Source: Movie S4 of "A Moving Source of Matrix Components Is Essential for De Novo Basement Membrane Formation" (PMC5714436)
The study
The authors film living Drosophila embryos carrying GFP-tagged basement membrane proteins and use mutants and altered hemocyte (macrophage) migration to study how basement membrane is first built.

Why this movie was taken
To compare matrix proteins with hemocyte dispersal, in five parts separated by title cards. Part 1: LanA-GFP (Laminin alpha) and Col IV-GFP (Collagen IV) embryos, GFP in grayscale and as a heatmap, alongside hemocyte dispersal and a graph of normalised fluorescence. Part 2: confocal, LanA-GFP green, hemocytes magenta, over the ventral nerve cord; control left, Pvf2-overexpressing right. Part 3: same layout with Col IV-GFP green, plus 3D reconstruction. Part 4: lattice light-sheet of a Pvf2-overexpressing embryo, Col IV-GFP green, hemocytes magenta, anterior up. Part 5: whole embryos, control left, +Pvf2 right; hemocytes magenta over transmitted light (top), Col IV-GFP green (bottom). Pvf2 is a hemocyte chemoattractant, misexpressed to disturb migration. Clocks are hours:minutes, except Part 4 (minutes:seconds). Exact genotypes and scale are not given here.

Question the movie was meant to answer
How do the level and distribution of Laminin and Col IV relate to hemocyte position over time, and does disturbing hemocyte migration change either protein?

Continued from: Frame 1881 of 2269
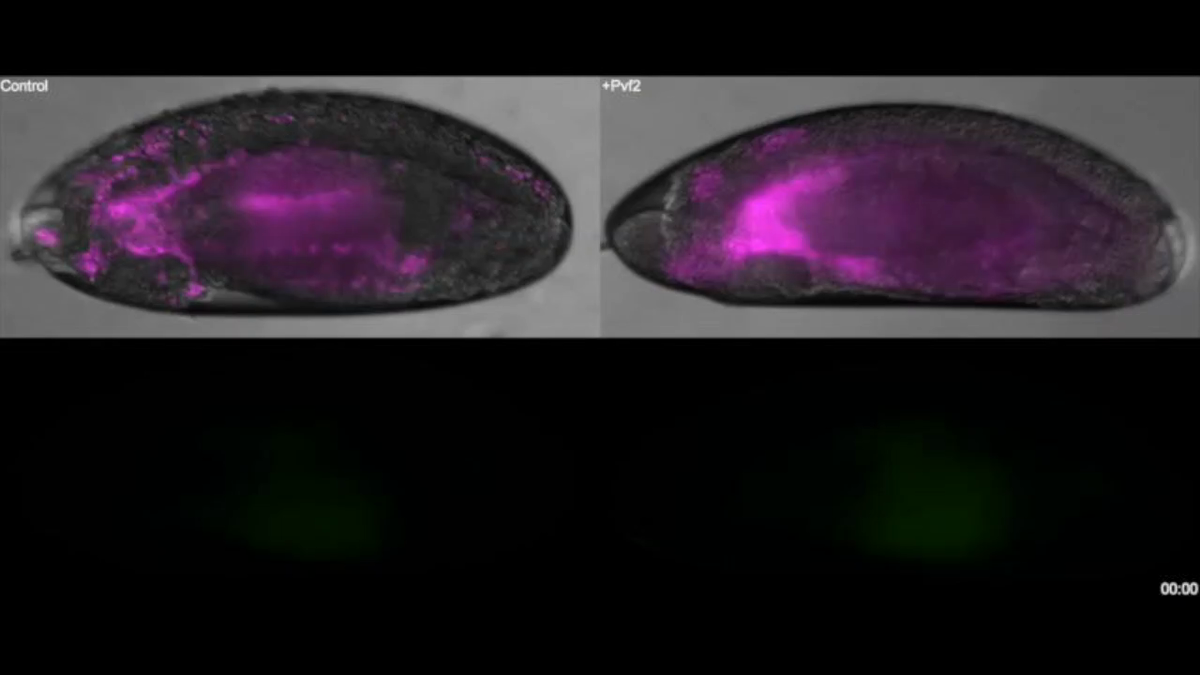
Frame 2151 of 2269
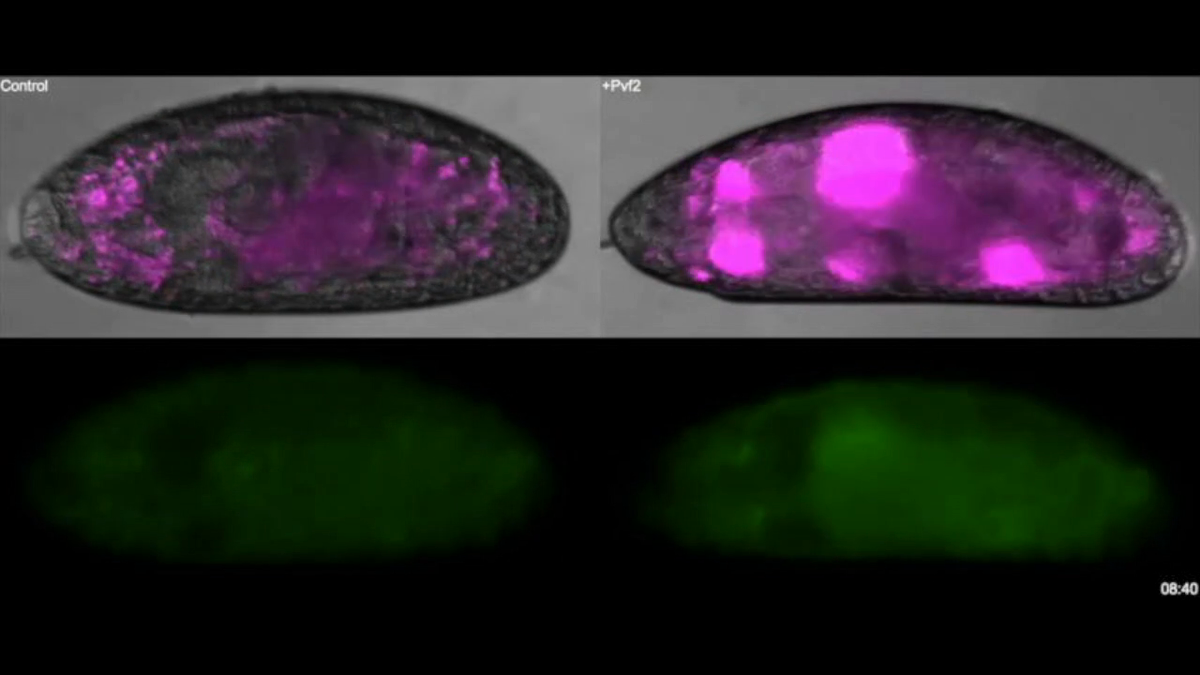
Clumped hemocytes still supply plenty of Collagen IV, but it accumulates unevenly. Control macrophages scatter through the head and body, and Col IV starts to rise outside the yolk by about 03:30, then climbs into fairly even signal. In the Pvf2 embryo the anterior mass rounds into a compact aggregate by 02:48, then shifts to one side as the midgut forms lobes, while smaller clumps persist in the head and along the opposite flank. Misplaced Pvf2 is probably holding cells around local sources, overriding their normal mutual repulsion.

Col IV begins rising there at about the same time but climbs faster, gaining roughly half as much again as the control by 08:24. It is strongest at the large aggregate, with spots near the head clumps. Since that aggregate was bright at 02:48 without matching Col IV, channel bleed-through is an unlikely cause. Reduced hemocyte output now seems a weaker explanation for the bare nerve cord; poor distribution fits better.

The posterior body also brightens, from less than half the aggregate's level near 05:20 to about two thirds by 08:24, so some Collagen IV may travel or come from the few hemocytes there. Yolk glow and out-of-focus blur prevent telling bound matrix from soluble protein.

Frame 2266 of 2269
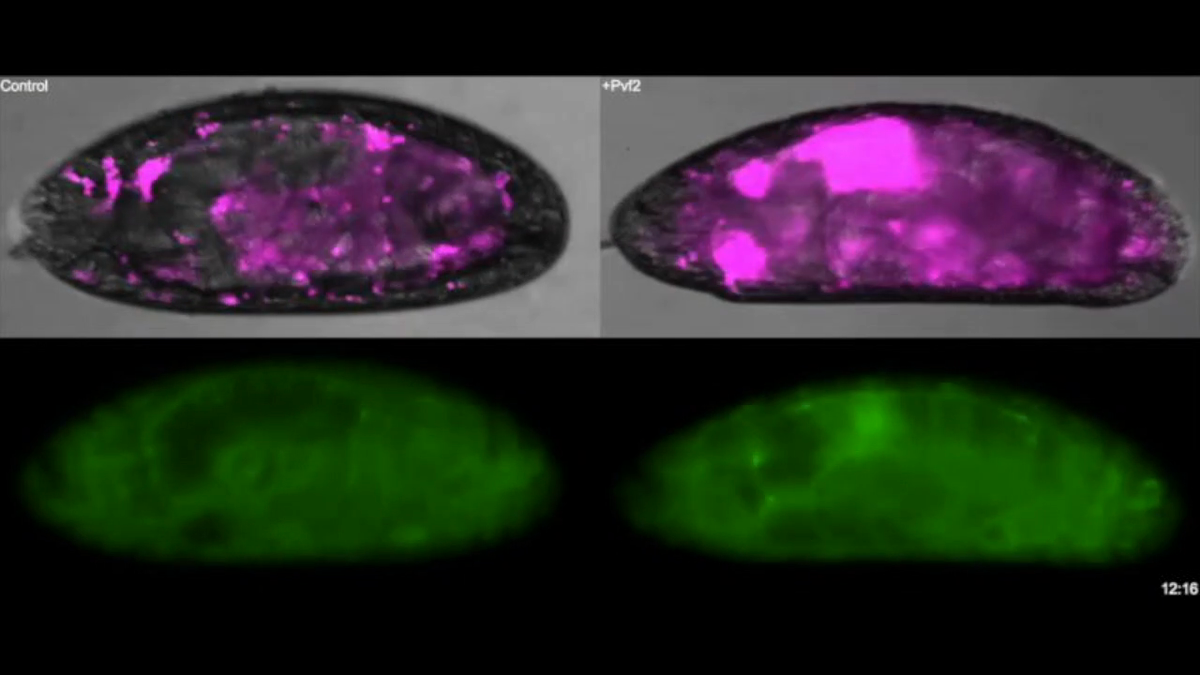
Collagen IV now fills both embryos, and in the Pvf2 embryo its broad distribution evens out with time while bright spots persist at trapped hemocytes. In the control it brightens fairly evenly and outlines organs, including a mid-body ring that is probably gut. An elongated dim region from head to mid-body is probably the condensed nerve cord. No such continuous region is clear in the Pvf2 embryo, so condensation may be impaired, though tilt or the overlying clump could hide it. In other work, trapping hemocytes in the head almost stops condensation (PMC10390342).

The large Pvf2 aggregate persists, while the posterior clump breaks into smaller patches after about 11:06. Col IV at the large aggregate brightens until about 11:06, then levels off. Bright spots also mark the head. Yet the aggregate is by then only about 1.3 times as bright as the posterior body, which now exceeds the control's.

This catching up suggests some transport, late dispersal or another source such as fat body. Together with the nerve cord views, it supports dispersed hemocytes being needed for timely local Collagen IV assembly, but less so for Laminin; this blurred view cannot show whether the late posterior signal is assembled basement membrane.

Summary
Basement membrane forms here in steps: Laminin appears first, and Collagen IV joins later. Hemocytes disperse from the head and tail. In part 1 LanA climbs from about 01:10, late in stage 12, while hemocytes are still spreading; Col IV stays low until about stage 15, then rises steeply until the normalised traces meet near 15:16. On the control nerve cord, hemocytes join into a midline file by about 01:30 and form three rows by 04:20. With Pvf2 most stay clumped anteriorly, yet LanA lies far behind them from 00:00 and later shifts from the midline to the edges. Col IV at 00:00 is mostly inside or against hemocytes; by 03:00 it forms a head-to-tail network in the control but mainly anterior structures with Pvf2. Over 09:52 (minutes:seconds), one Col IV-containing hemocyte touches and parts from its neighbours and cycles its lamella without visibly depositing matrix. Over 12:16, Col IV rises throughout both whole embryos; with Pvf2 it is first concentrated at trapped hemocytes, then spreads more evenly, leaving bright spots. Laminin probably spreads or has other sources, whereas Collagen IV probably acts closer to its producers, at least at first.

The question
The movie answers partly. Timing is clear: Laminin rises during dispersal and Col IV mainly after it (frames 206–661), though normalised traces cannot compare amounts. Disturbing migration has little effect on early Laminin coverage (766–951), although midline LanA falls from about 02:15. Col IV changes strongly in distribution: the nerve cord away from hemocytes stays nearly bare over three hours (1061–1376), and whole embryos are uneven at first but less so by 12:16, while total signal is not reduced (1881–2266). Prompt, even Col IV assembly therefore seems to need dispersed hemocytes; whether the later posterior signal is assembled matrix is not shown. The movie does not show deposition itself, separate transport from other sources, or exclude effects of Pvf2 on hemocyte number or stage. Few embryos are shown.

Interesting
First, the hemocyte in part 4 repeatedly covers and uncovers a surface without leaving a visible Col IV sheet, while a fibrous band persists after other hemocytes withdraw. Another movie of this study marks small new Col IV deposits near hemocytes within minutes, so detection alone may not explain this. Assembly may need longer contact, prior Laminin or accumulated soluble protein. I am fairly sure of the behaviour, unsure of the cause. Pulse-labelled or photoconvertible Col IV, with and without Laminin, would test this.

Second, Col IV in the Pvf2 whole embryo climbs faster than in the control and is brightest at the aggregate. Crowding could concentrate secreted protein, or Pvr signalling could raise production. Confidence is moderate, because yolk glow, about twice as bright in this embryo from the start, and blur contribute. Count hemocytes, measure Col IV transcripts per cell, and clump hemocytes without activating Pvr.

Third, the elongated dim region, probably condensed nerve cord, is clear in the control at 12:16 but not with Pvf2. Uneven Col IV may impair condensation: in other work, holding hemocytes in the head almost stops it (PMC10390342). Confidence is low for this embryo, given possible tilt. Image a nerve cord marker in matched embryos and test whether restoring Col IV from another tissue rescues cord length.

